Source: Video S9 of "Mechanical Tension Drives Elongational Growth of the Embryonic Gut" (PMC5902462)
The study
The authors dissect the gut from chicken embryos (mostly day 8, E8), remove the mesentery, and culture it for up to 48 h with or without a small weight pulling along its length. They ask how mechanical tension affects the organ. A pin through the stomach holds the upper end; a steel weight is attached to the far end of the hindgut, and the gut hangs in a tube of culture medium.

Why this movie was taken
To check the state of the cultured organ early on, about 1 h after culture began. It shows one whole gut carrying a 1 mg weight (figure legend: 80 Pa applied stress), with the tube in a 37 °C water bath. Single greyscale panel; no fluorescent marker is mentioned. The gut's long axis runs horizontally in the frame. The printed clock (min:sec) runs from 00:00 to 59:55. The methods give 0.5 Hz imaging, but the clock implies about 5 s per file frame, with about half the frames repeats. Scale bar 1000 µm.

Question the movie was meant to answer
Does the gut's shape or brightness change over the hour, and if so where and how?

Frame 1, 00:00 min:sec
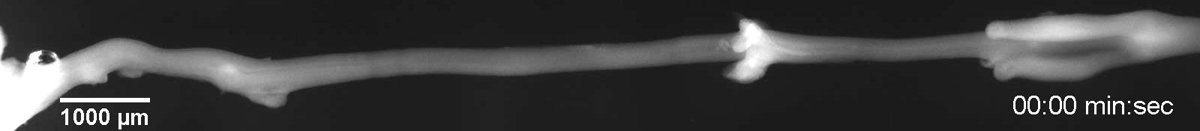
This is the embryonic chick gut as a living, muscular tube, stripped of its mesentery and stretched along its axis. Anatomy suggests that the bright mass around the pin is the stomach, followed by the duodenum with tags of attached tissue, probably pancreas or mesentery remnants. The slender jejunum runs to a bright, two-lobed stump, most likely the cut yolk stalk at the umbilicus. Beyond it, the ileum passes between paired caeca, whose free tips point toward the stomach; the weighted hindgut continues out of view.

An epithelium lines the tube, wrapped in mesenchyme and smooth muscle. In other chick guts of E6–E9, the circular muscle contracts spontaneously and carries ring-like constrictions along the tube, even with neuronal sodium channels blocked (tested at E7 and E9); the caeca stay still until E9 [PMC5319669]. At E9 these rings follow calcium waves passed through gap junctions between muscle cells [PMC11458798]. Longitudinal muscle matures later.

The experiment asks whether the organ stays active and intact under a slow pull that tissue can resist elastically, or yield to by creep and growth.

At the start, the load holds the jejunum and ileum nearly straight, while the duodenum keeps gentle bends. The wall looks continuous, without tears or a deep constriction. Two faint, darker bands already cross the first third of the jejunum. They could be shallow constrictions, but one frame cannot reveal whether the muscle is contracting.

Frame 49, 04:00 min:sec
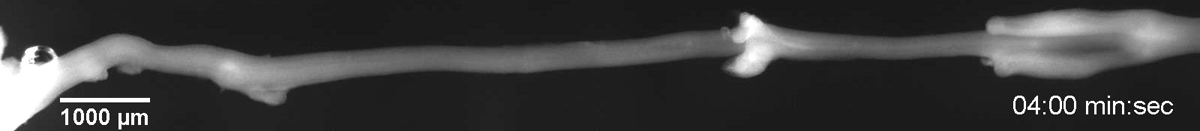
The circular muscle is already driving several contraction rings at once, and they do not all travel the same way. In the jejunum, one ring starts about 1.5 mm beyond the tissue tags at 00:00 and runs toward the yolk stalk at 13 µm/s, nearing the stump by 03:55. A second emerges from the duodenum, passes the tags at about 02:05 and follows at a similar speed. It ends 1.7 mm along at about 03:50, where it meets the backward-running half of a ring newly started just short of mid-jejunum. Colliding rings probably die because the muscle behind each is still recovering.

Each ring is a narrow, darker band with a sharp front. The tube is about 4% slimmer there than just ahead, so constriction darkens this wall, as in other E6–E8 chick guts, where shallow rings transmit less light [PMC5319669].

The ileal muscle is active too. Its fainter bands run from the caeca toward the yolk stalk, one crossing between 01:10 and 03:40 at 10 µm/s. In the hindgut, bands move toward the caeca roughly every 50 s. This fits the two opposed wave sources known from E6–E8, hindgut and duodenum or stomach.

Stump and caeca together shift about 35 µm toward the stomach by 02:30 and return by 03:50; the ileum keeps its length.

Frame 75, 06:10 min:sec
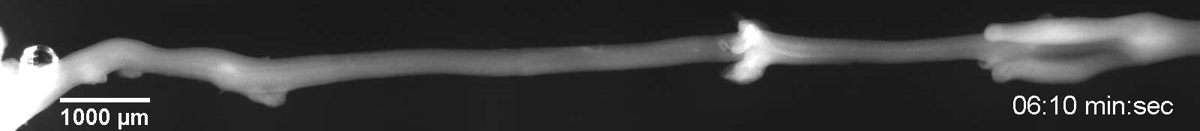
The jejunal muscle starts another contraction ring away from the duodenum. At about 04:30 a dark band arises some 1.6 mm beyond the tissue tags and splits. One half runs toward the yolk stalk at 13–14 µm/s, passing mid-jejunum by 05:45. The other runs back toward the duodenum and meets a ring arriving from there about 1 mm beyond the tags at 05:10; both vanish. The muscle itself can therefore initiate a ring along the tube, and a ring can be relayed in either direction. The narrowing remains shallow, far from closing the lumen.

Beyond the yolk stalk, the ileal muscle carries a fainter ring the opposite way, from the caeca at about 03:15 to the stalk by 05:45, at 11 µm/s. Jejunal and ileal rings thus converge on the stalk. I cannot see what happens beneath the bright stump.

The organ also swings passively. The stump and caeca shift sideways together by about 70 µm, while the duodenum moves less, as expected for a hanging tube. The stump keeps its form and its distance from the caeca is unchanged, so the ileum shows no clear stretch or shortening under the weight.

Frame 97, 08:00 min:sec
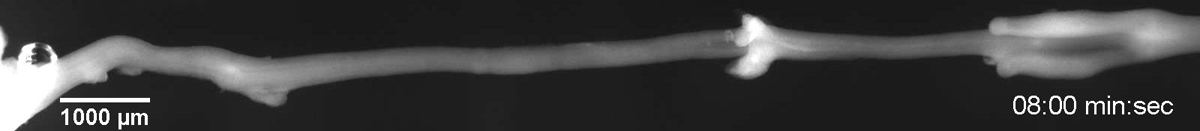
The jejunal muscle now starts rings at two separate places. One arises about 0.8 mm beyond the tissue tags at 06:10–06:20 and runs toward the yolk stalk at 13–14 µm/s, while its backward half meets a duodenal ring near the tags at 07:00. Roughly 2 mm ahead of it, the ring from 04:30 continues to the stalk. At about 07:30 another starts just past mid-jejunum. Its backward half meets the oncoming ring by 08:00, and both disappear, while its forward half carries on.

Because these rings come from different sites, the spacing between them does not report the rhythm of one pacemaker. Passive swaying cannot explain bands that diverge, travel at a steady speed and cancel on meeting. Excitation relayed between circular muscle cells, with a recovery period behind each ring, can.

The ileal muscle behaves in the same way. A ring leaving the caecal end at about 06:15 stops near mid-ileum at 07:10, where it meets one half of a locally started ring; the other half goes on toward the stalk.

The stump and caeca shift by only tens of micrometres, without an obvious change in form. The loaded gut stays active with no clear sustained stretch.

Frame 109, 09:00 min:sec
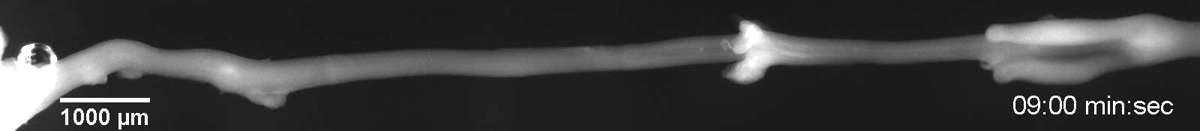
The jejunum receives its next contraction ring from the duodenum. A dark band travels down the duodenum, passes the tissue tags at about 08:15 and lies roughly 0.7 mm beyond them by 09:00, moving at about 14 µm/s. The rhythm that feeds this wave therefore sits upstream of the jejunum, not at the tags themselves.

The band in the distal jejunum has a different origin: it is the ring that started just past mid-jejunum at 07:30, and it advances at 13 µm/s toward the stump. Neither ring closes the tube. In the ileum, another faint ring runs the opposite way, having left the caecal end just before 08:00, and reaches mid-ileum by about 09:00. The jejunum and ileum are thus driven from opposite ends, in line with the pattern known for E6–E8 chick gut.

The yolk-stalk stump drifts sideways by about 60 µm, and both stump and caeca move some 30 µm toward the stomach. The ileum therefore keeps its length. The small approach could be slight jejunal shortening or sway, but it gives no sign of creep under load.

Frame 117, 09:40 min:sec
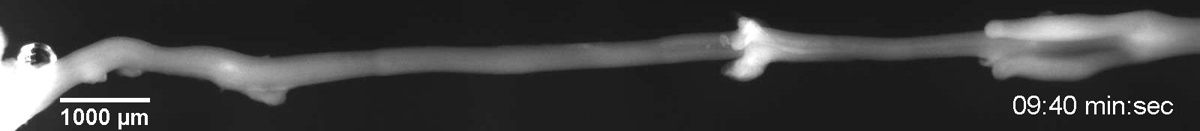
The ring from the duodenum passes through the first third of the jejunum. It moves about 0.5 mm between 09:00 and 09:40, still near 14 µm/s, so it neither speeds up nor dies as it enters the jejunum. This fits excitation handed between neighbouring circular muscle cells, with each band tightening only slightly. Ahead of it, the ring that started just past mid-jejunum reaches the yolk stalk at about 09:45 after holding 13 µm/s.

The ileal muscle has two rings under way at once, both heading toward the stalk: the one now past mid-ileum and a successor that leaves the caecal end at about 09:15. Their spacing of a little over a minute is close to the beat of the hindgut, the likely source of these rings, although the bright caeca hide the link.

The yolk-stalk stump rises sideways by about 35 µm with its lobes unchanged, and shifts only some 10 µm toward the stomach. The caeca make a similar small move. This is most simply passive sway; the weight produces no visible stretch.

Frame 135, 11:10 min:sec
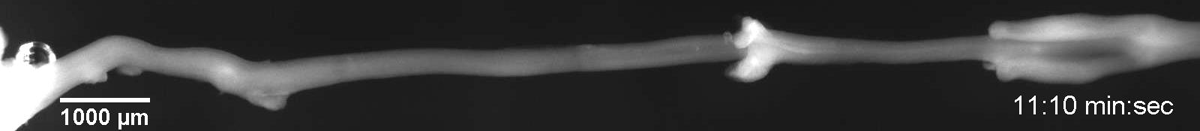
Two jejunal rings meet and cancel. The one from the duodenum covers more than 1 mm after 09:40 and reaches mid-jejunum at about 10:50. There it meets the backward half of a ring that started slightly farther along at about 10:35; the forward half of that new ring is some two-thirds of the way to the stalk by 11:10. Another ring starts at about 10:40, roughly 0.5 mm beyond the tissue tags, and spreads both ways: some 0.3 mm toward the stalk by 11:10, and back toward the duodenum. New rings therefore arise at several sites rather than one fixed pacemaker.

The ileal rings are visible beyond the stalk, but they travel toward it from the caeca: one arrives at about 10:30 and the next crosses mid-ileum at 10:50. Nothing shows a jejunal ring entering the ileum, and converging rings would be expected to cancel near the stalk.

The stump and caeca together move about 40 µm away from the stomach, roughly undoing their earlier approach. The ileum keeps its length, so reversible sway or slight jejunal shortening and relaxation fits better than creep. The region where the caeca join the hindgut shifts sideways without clear contraction.

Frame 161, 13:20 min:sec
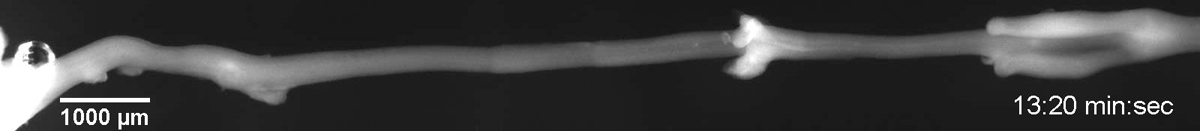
The jejunal muscle carries the ring that started near the tissue tags at about 10:40 steadily to mid-jejunum, covering about 1.7 mm by 13:20 at 12 µm/s. The ring about 1.3 mm ahead of it is not its predecessor from the tags: it arose near mid-jejunum at about 11:55. An older mid-jejunal ring has meanwhile reached the stalk, at about 12:05. The even pace supports excitation relayed between neighbouring muscle cells. Several start sites share the work, so successive rings in one stretch of jejunum need not keep a regular interval. No successor has yet passed the tags, though a ring that started near the stomach end of the duodenum at about 12:40 is on its way.

In the ileum, one ring reaches the stalk from the caeca at about 12:15. The next leaves the caecal end at 11:35 and ends near mid-ileum at 12:40, where it meets one half of a locally started ring.

Both margins of the tube where the caeca join the hindgut shift sideways together by about 60 µm, which indicates sway rather than contraction. The stump and caeca hold their positions along the gut to within some 30 µm, so the load causes no visible stretch.

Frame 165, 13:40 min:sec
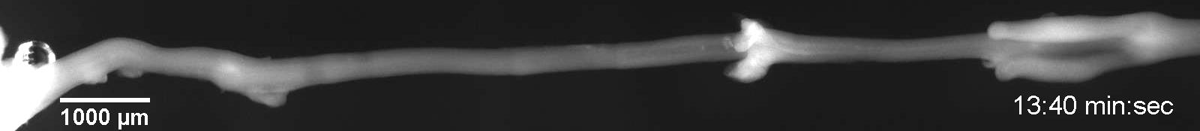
The first part of the jejunum fires again, at two spots almost together. By 13:40 dark bands appear about 0.6 and 1.2 mm beyond the tissue tags, in muscle that looked even at 13:20. Two neighbouring starts within about 10 s suggest that this stretch had recovered and was close to threshold throughout. They come some 3 min after the ring that began here at about 10:40. The muscle still excites itself repeatedly, but from shifting sites.

The two earlier rings keep moving toward the yolk stalk. Both the one near mid-jejunum and the one ahead of it advance about 0.25 mm in 20 s, their earlier pace of 12–13 µm/s. The tube narrows only slightly. In the ileum, the half-ring left from the local start at about 12:35 is still creeping toward the stalk, at about 6 µm/s, slower than other ileal rings.

The yolk-stalk stump moves sideways about 30 µm by 13:30 and little more by 13:40, its lobes unchanged, with some 15 µm of movement away from the stomach. That is most simply passive sway.

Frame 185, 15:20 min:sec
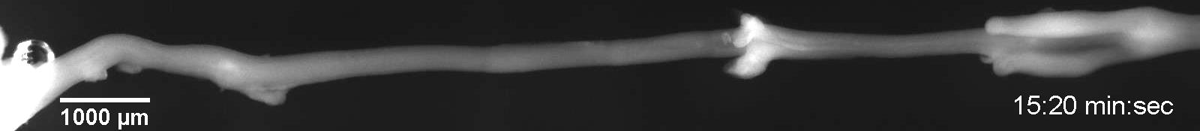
The twin firing resolves into travelling rings. The inner halves of the two bands meet about 0.9 mm beyond the tissue tags just after 13:40 and cancel. The backward outer half meets a duodenal ring at the tags at about 14:05. The forward outer half runs on, covering about 1 mm to reach mid-jejunum by 15:20 at 12 µm/s. The ring ahead covers 1.1–1.2 mm at the same pace, so the two stay about 1.4 mm apart. Because they began at different places about 3 min apart, that spacing does not measure a firing interval.

The oldest ring keeps its speed to the stump, reaching it at about 14:35, and is lost beneath the bright tissue. The last caeca-derived activity reaches the stalk from the other side at about 14:00; the ileal muscle is then quiet. In the duodenum, a ring now runs backward, from about 14:30 to the stomach end by 15:10, so the duodenum too has start sites along its length.

Where the caeca join the hindgut, both margins shift together, about 20 µm one way and then 75 µm back, with little change in width: sway, not contraction. Stump and caeca move some 20 µm away from the stomach and back, so there is still no creep.

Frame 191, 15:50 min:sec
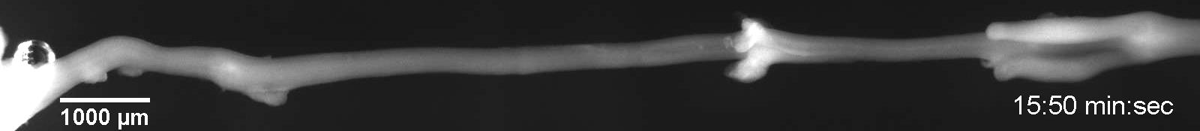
The jejunal circular muscle still relays both contraction rings toward the yolk stalk at a steady pace. The trailing dark band moves from mid-jejunum about 0.35 mm farther on by 15:50, and the leading band, in the distal third, advances by a similar amount; both keep close to 12 µm/s, so the leading ring is not slowing. The narrowing at each band remains shallow.

The next ring for the jejunum is probably already travelling down the duodenum, where a start near its middle at about 15:25 sends one half toward the jejunum and the other back toward the stomach. No ring crosses the ileum during these 30 s, although the hindgut keeps up its slow beat; either its rings fail in the caecal region or they are too faint to follow there.

The caeca drift sideways smoothly by about 60 µm, with both margins and the gap beside the ileum moving together, and the yolk-stalk stump follows by less. Their outlines persist, so this is passive sway, and the gut shows no measurable lengthening under the weight.

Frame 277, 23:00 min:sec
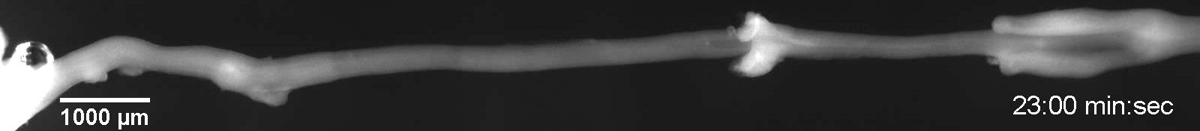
The jejunal muscle keeps firing, but the start sites move into the jejunum. At 17:00 the distinct ring about 1 mm beyond the tissue tags is a meeting point: a duodenal ring collides there with the backward half of one started slightly farther on at 16:40. More starts follow at 18:10 in the distal half, at 18:55 beside the tags, at 20:30 about 1.2 mm along and at 22:20 about 1.6 mm along. Forward halves run to the stalk at 10–15 µm/s; backward halves run to the tags or meet duodenal rings. The band near the tags at 23:00 is part of such a meeting.

The ileum stays without rings from the caeca. Between 16:40 and 18:05 a short stretch instead widens by about 15 µm, darkens and shifts some 0.5 mm toward the caeca, then collapses. This is probably a pocket of luminal fluid, perhaps pushed by a jejunal ring that crossed the stalk. At about 19:55 and 21:55 the ileal muscle starts its own rings, which spread both ways.

From about 18:20 the stump and caeca drift together by some 70 µm away from the stomach, so the ileum keeps its length and the segment above lengthens by about 1%. This could be muscle relaxation, straightening duodenal bends or the first creep under load. At 23:00 the stump also jumps sideways and its lobes look farther apart, probably because the hanging gut rolled.

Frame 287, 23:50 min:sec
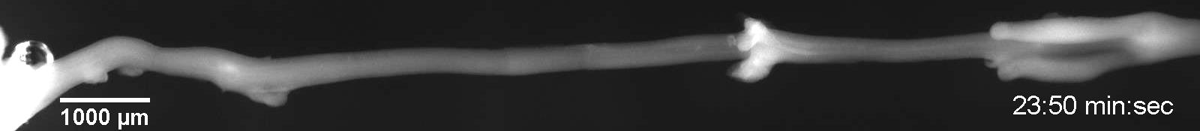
Two separate contraction rings travel in convoy toward the yolk stalk. The one near mid-jejunum, started at 22:20, and the one about 0.9 mm ahead of it, started at 20:30, each advance 0.5–0.6 mm by 23:50, at 10.6 and 12 µm/s. Both can be followed back to their own start, so they are not the two ends of a single contracted segment; the brighter wall between them is relaxed muscle, slightly wider than the dark constriction behind it.

The band near the tissue tags at 23:00 did not simply fail to spread. It ran forward until it met the backward half of the 22:20 ring about 0.7 mm along at 23:10, and both vanished, as colliding excitation should. In the ileum, the distal half of the ring started at 21:55 reaches the caecal end at about 23:05, so ileal muscle too can conduct away from the stalk.

The yolk-stalk stump sways sideways about 55 µm with its lobes intact. Stump and caeca shift roughly 20–25 µm back toward the stomach. This small, partial reversal leans toward sway or muscle tone over creep.

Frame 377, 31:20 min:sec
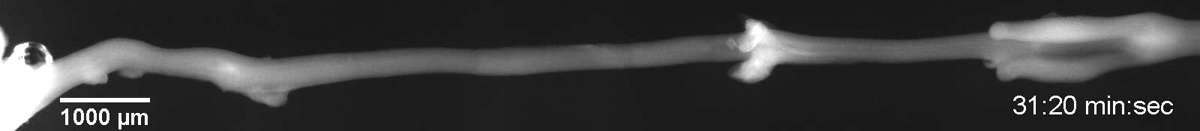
The jejunal muscle settles into a regular rhythm, with its lead site about 1.1–1.7 mm beyond the tissue tags. New rings start there at about 24:05, 26:05, 27:40 and 29:40, following the one at 22:20, so the interval is 1.6–2 min. Each splits. The forward half runs to the stalk at 10–12 µm/s; the backward half runs at 12–14 µm/s toward the duodenum, where it usually cancels a duodenal ring 0.6–0.7 mm beyond the tags. The bands near the tags at about 25:00 and 30:00 are these backward halves and the duodenal rings they meet, not the beginning of the rings seen farther along. The backward half of the 27:40 ring reaches the tags by 29:20. A fast local rhythm probably lets this site capture the jejunum ahead of the duodenum.

The ileal muscle starts a ring near its stalk end at 24:50; the distal half reaches the caecal end at about 26:35. No ring can be followed there afterwards, although the hindgut still beats about once a minute.

The yolk-stalk stump moves about 40 µm away from the stomach by 30:00, then mostly returns; the caeca follow with about half that shift. Stump and caeca remain roughly 35–65 µm beyond their starting positions, without further steady creep.

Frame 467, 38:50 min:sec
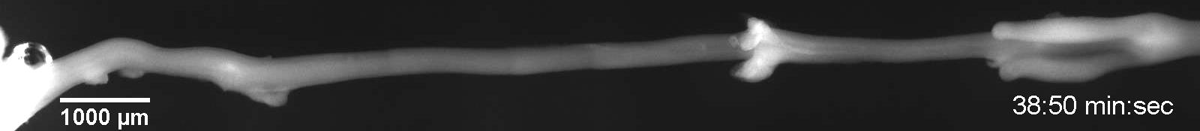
Duodenal rings regain the jejunum. One passes the tissue tags at about 32:45 and runs some 1.5 mm before meeting a ring started 1.8 mm along at 33:50; that pair accounts for the two bands seen then. A start at 34:55, about 0.5 mm beyond the tags, gives one ring that covers about 3.2 mm by 38:50 at 13 µm/s. Two more start in the distal duodenum at about 35:35 and 36:25. Each sends one half backward to the stomach end and the other into the jejunum. At 37:40 the first of these is colliding with a ring started 1.9 mm along at 37:25, so the paired bands are separate rings, not the ends of one contracted segment.

In the ileum, rings again run from the caeca to the stalk, at about 32:10–33:45 and 35:45–37:25. They move at 15–17 µm/s, faster than early in the hour. After their absence, the muscle may be more fully recovered and conduct faster.

The caeca sway sideways, and their brightness changes with position. The lobes of the stump also turn slightly, so the hanging gut probably rolls as it swings. Stump and caeca move some 35–45 µm away from the stomach by 37:40, then return about a third of that by 38:50. This favours elastic give, muscle tone or sway, but does not exclude slight creep.

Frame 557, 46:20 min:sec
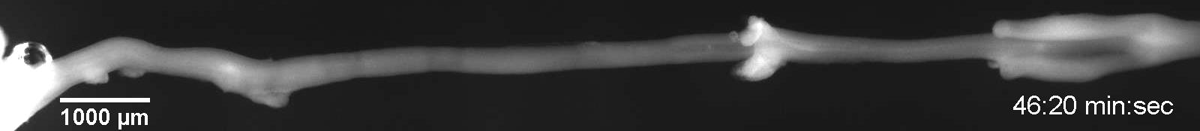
The muscle now drives rings out of the jejunum in both directions. A ring started 0.8 mm beyond the tissue tags at 41:50, just as a duodenal ring arrived there, runs toward the stalk at 13 µm/s and has covered 2.8 mm by 45:00. The next starts 1.3 mm along at 43:15. Its forward half follows at 11 µm/s, while its backward half passes the tags at 44:25 and runs the whole length of the duodenum, reaching the stomach end at about 46:25. The jejunum can therefore pace the duodenum, the reverse of the early pattern. In the distal jejunum, a ring ends at about 41:35 where it meets one newly started there. At 46:20 another starts about 2 mm along, with a separate band nearer the tags.

The ileum carries three rings from the caeca toward the stalk, entering at about 39:15, 41:30 and 42:35, at 10–14 µm/s. The last is the slowest, probably because it follows closely in muscle still recovering.

Where the caeca join the hindgut, both margins move sideways together by about 80 µm between 42:40 and 43:50, then partly return, with little change in width: sway, not contraction. Stump and caeca stay within some 30–40 µm along the gut, without a sustained trend.

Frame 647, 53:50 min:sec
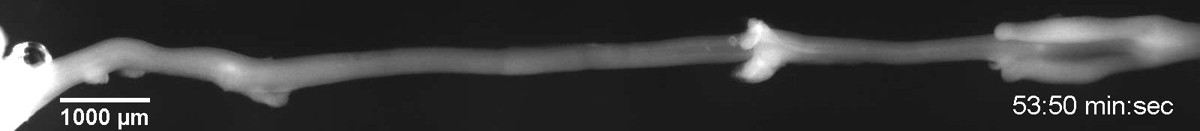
The jejunal pattern breaks up, and one ring runs backward for a long way. At 49:00 a band starts about 3 mm beyond the tissue tags and travels toward the duodenum at 12–13 µm/s. It is the band about 1 mm ahead of the narrow proximal ring at 50:00; that proximal ring comes from near the tags, and the two approach each other and meet about 1.4 mm along at 50:35. No forward half of the 49:00 ring is visible, perhaps because another ring had just passed. After short backward rings reach the tags at 51:15, most of the jejunum is quiet until about 53:10. Starts then appear nearly together at several sites along its length.

In the ileum, a dark, slightly widened band leaves the stalk at about 48:25 and meets a ring from the caeca near mid-ileum at 49:30. Its timing fits a jejunal ring that crossed the stalk, but the stump hides the passage. Another ring crosses from the caeca to the stalk by 52:25, and a local one starts at 52:55.

The stump and caeca move toward the stomach together, the larger shift being some 40–50 µm by 52:40, and return after it. The ileum thus keeps its length. Slight, reversible shortening above it or sway could explain this; creep could not. The stump tilts slightly with its lobes intact, as in earlier rolling.

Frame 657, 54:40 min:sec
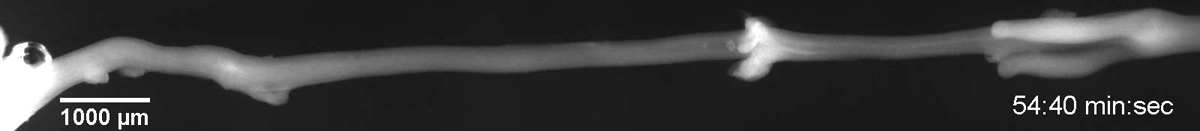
A jejunal ring ends in a collision rather than fading. Started about 2.1 mm beyond the tissue tags at 53:15, it runs toward the stalk past mid-jejunum at about 15 µm/s. At 54:25, some 3.1 mm along, it meets the backward half of a ring that began farther down the jejunum at 53:30, and neither band continues. The next ring has not reached the jejunum, but one starts in the distal duodenum at about 54:25 and spreads both ways.

The ileal muscle finishes its own firing from 52:55: one half reaches the stalk at about 54:05 and the other the caecal end at about 54:20, so this local start excited almost the whole ileum.

The loaded end of the gut sways and rolls. Both margins where the caeca join the hindgut shift about 30 µm one way, then roughly 75 µm back, with little change in width. The lower caecum swings about 100 µm and becomes more distinct, and the stump's lobes tilt without breaking up, which suits rotation better than contraction. Stump and caeca also move some 35–40 µm toward the stomach, so the ileum keeps its length. This resembles the earlier reversible excursions and is opposite to creep.

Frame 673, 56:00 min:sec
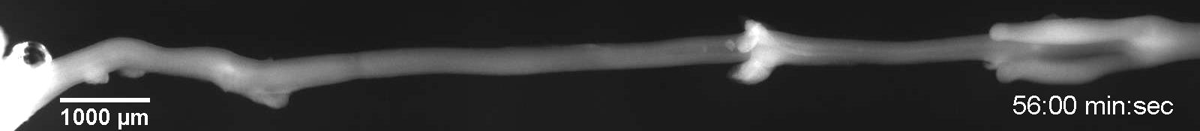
The distal duodenum supplies the next jejunal ring. The ring that started there at about 54:25 passes the tissue tags at 54:55, lies roughly 0.5 mm beyond them at 55:20 and shows as a narrow darker band about 1 mm along by 56:00. It moves at about 17 µm/s, a little faster than most, as might be expected in muscle that has rested since the last firing. The other half of the same start has run back to the stomach end by 55:40. At about 55:55 a further ring starts beside the tags. The start sites have therefore shifted to the duodenal end again. The narrowing stays shallow.

No ring crosses the ileum in this interval, while bands in the hindgut continue at close to one a minute; not every hindgut beat is passed on to the ileum.

Where the caeca join the hindgut, both margins move sideways together by about 50 µm after 55:20, without a clear change in width. The gap beside the lower caecum opens, which fits sway with rolling. Stump and caeca stay within about 20 µm along the gut, so their recent shift toward the stomach has not yet reversed, and nothing suggests creep.

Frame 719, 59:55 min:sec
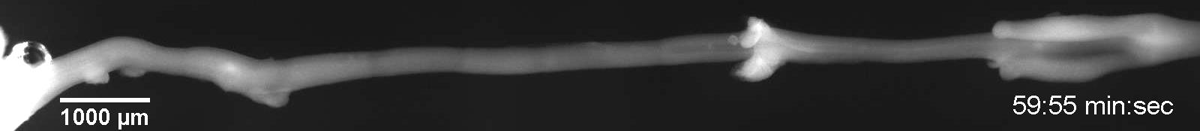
The circular muscle stays active to the end of the hour, with two separate rings travelling together toward the yolk stalk. The leader starts about 1.7 mm beyond the tissue tags at 56:25, cancelling the duodenal ring behind it; the follower began beside the tags at 55:55. They lie about 1.25 mm apart at 56:40, and both are about 2.5 mm farther on by 59:55, at 13 µm/s, much as in the first minutes. At 59:10 a third ring starts 1.7 mm along and splits.

The narrow bands seen in nearly the same place at 56:00, 57:20 and 59:55 are three different rings passing through, the last of them moving backward, so they do not mark a fixed wall feature.

In the ileum, one ring runs from the caeca at about 56:50 to the stalk by 59:20, at 11 µm/s. The two ends of the gut still send rings toward the stalk.

The upper caecum swings sideways about 40 µm after 59:15, dimming without narrowing, which fits rolling. In the last minute stump and caeca move some 30 µm away from the stomach, reversing much of their recent approach. No wall rupture is visible, and the gut ends about 1% longer above the stalk than at the start.

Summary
The E8 chick gut stays active as a living muscular tube while carrying a load. Its circular muscle sends shallow contraction rings along the wall throughout the hour. Each ring is a narrow dark band with a sharp front; in the jejunum the tube is about 4% slimmer there than just ahead. Jejunal rings run mostly toward the yolk stalk at 10–15 µm/s, but many start within the jejunum and split, sending one half back toward the duodenum. Where opposed rings meet, both vanish. The lead site moves: duodenum and jejunum share it early, a site 1.1–1.7 mm beyond the tissue tags leads from 22:20 to 29:40 at 1.6–2 min intervals, and the distal duodenum fires often later. At 44:25–46:25 a jejunal ring runs back through the whole duodenum.

The ileum is active too. Its fainter rings usually run the opposite way, from the caeca to the stalk, at about 9–17 µm/s, with quiet spells of several minutes. Hindgut rings run toward the caeca about once a minute. Opposed duodenal and hindgut sources are known from E6–E8 chick gut, and starts all along the midgut from E9 [PMC5319669]; this gut shows both. No calcium or muscle signal was recorded here.

The organ also swayed and rolled. Stump and caeca moved away from the stomach after 18:20 and ended roughly 70–90 µm farther away. The wall stayed continuous.

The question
Yes, but gross shape hardly changes: average jejunal and ileal calibre stays within a few percent, and the stump-to-caeca distance within about 1%. The changed look of the stump lobes and lower caecum fits rolling better than contraction.

Shape and brightness change locally, as travelling constrictions. In the jejunum they darken the wall by about 8% and are clear in single waves (22:20–29:40, 34:55–38:50, 56:25–59:55). The ileum and hindgut show them more faintly. Steady speed, splitting and mutual cancellation fit muscle-borne peristalsis and exclude sway, so the gut is active about an hour into culture under 1 mg. Without an inhibitor or an unloaded gut, the movie does not show what the tension itself does.

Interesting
Rings from jejunum and ileum converge on the yolk stalk and probably cancel there. Twice, when the ileum had no recent opposing ring, a dark, widened stretch moved away from the stalk (16:40–18:05 and 48:25–49:25). It could be luminal fluid pushed by a jejunal ring that crossed, or a local relaxation. Low confidence. Calcium imaging through the stalk, with dye in the lumen, would distinguish these.

The lead site drifts between duodenum and jejunum over minutes. Sites with similar intrinsic rhythm may compete, the one that recovers first capturing the rest; slow changes in local tone could also shift it. Moderate confidence in the drift, low in its cause. Cutting the gut between sites and comparing their rhythms would test this.

The segment above the stalk lengthens by about 1%, mostly between 18:20 and 25:00, while the ileum does not. Straightening duodenal bends, lower muscle tone or viscoelastic give could explain this; rolling might mimic it. Low confidence. Surface beads tracked from two angles, with weight removal and a blocker such as nifedipine, would separate these.

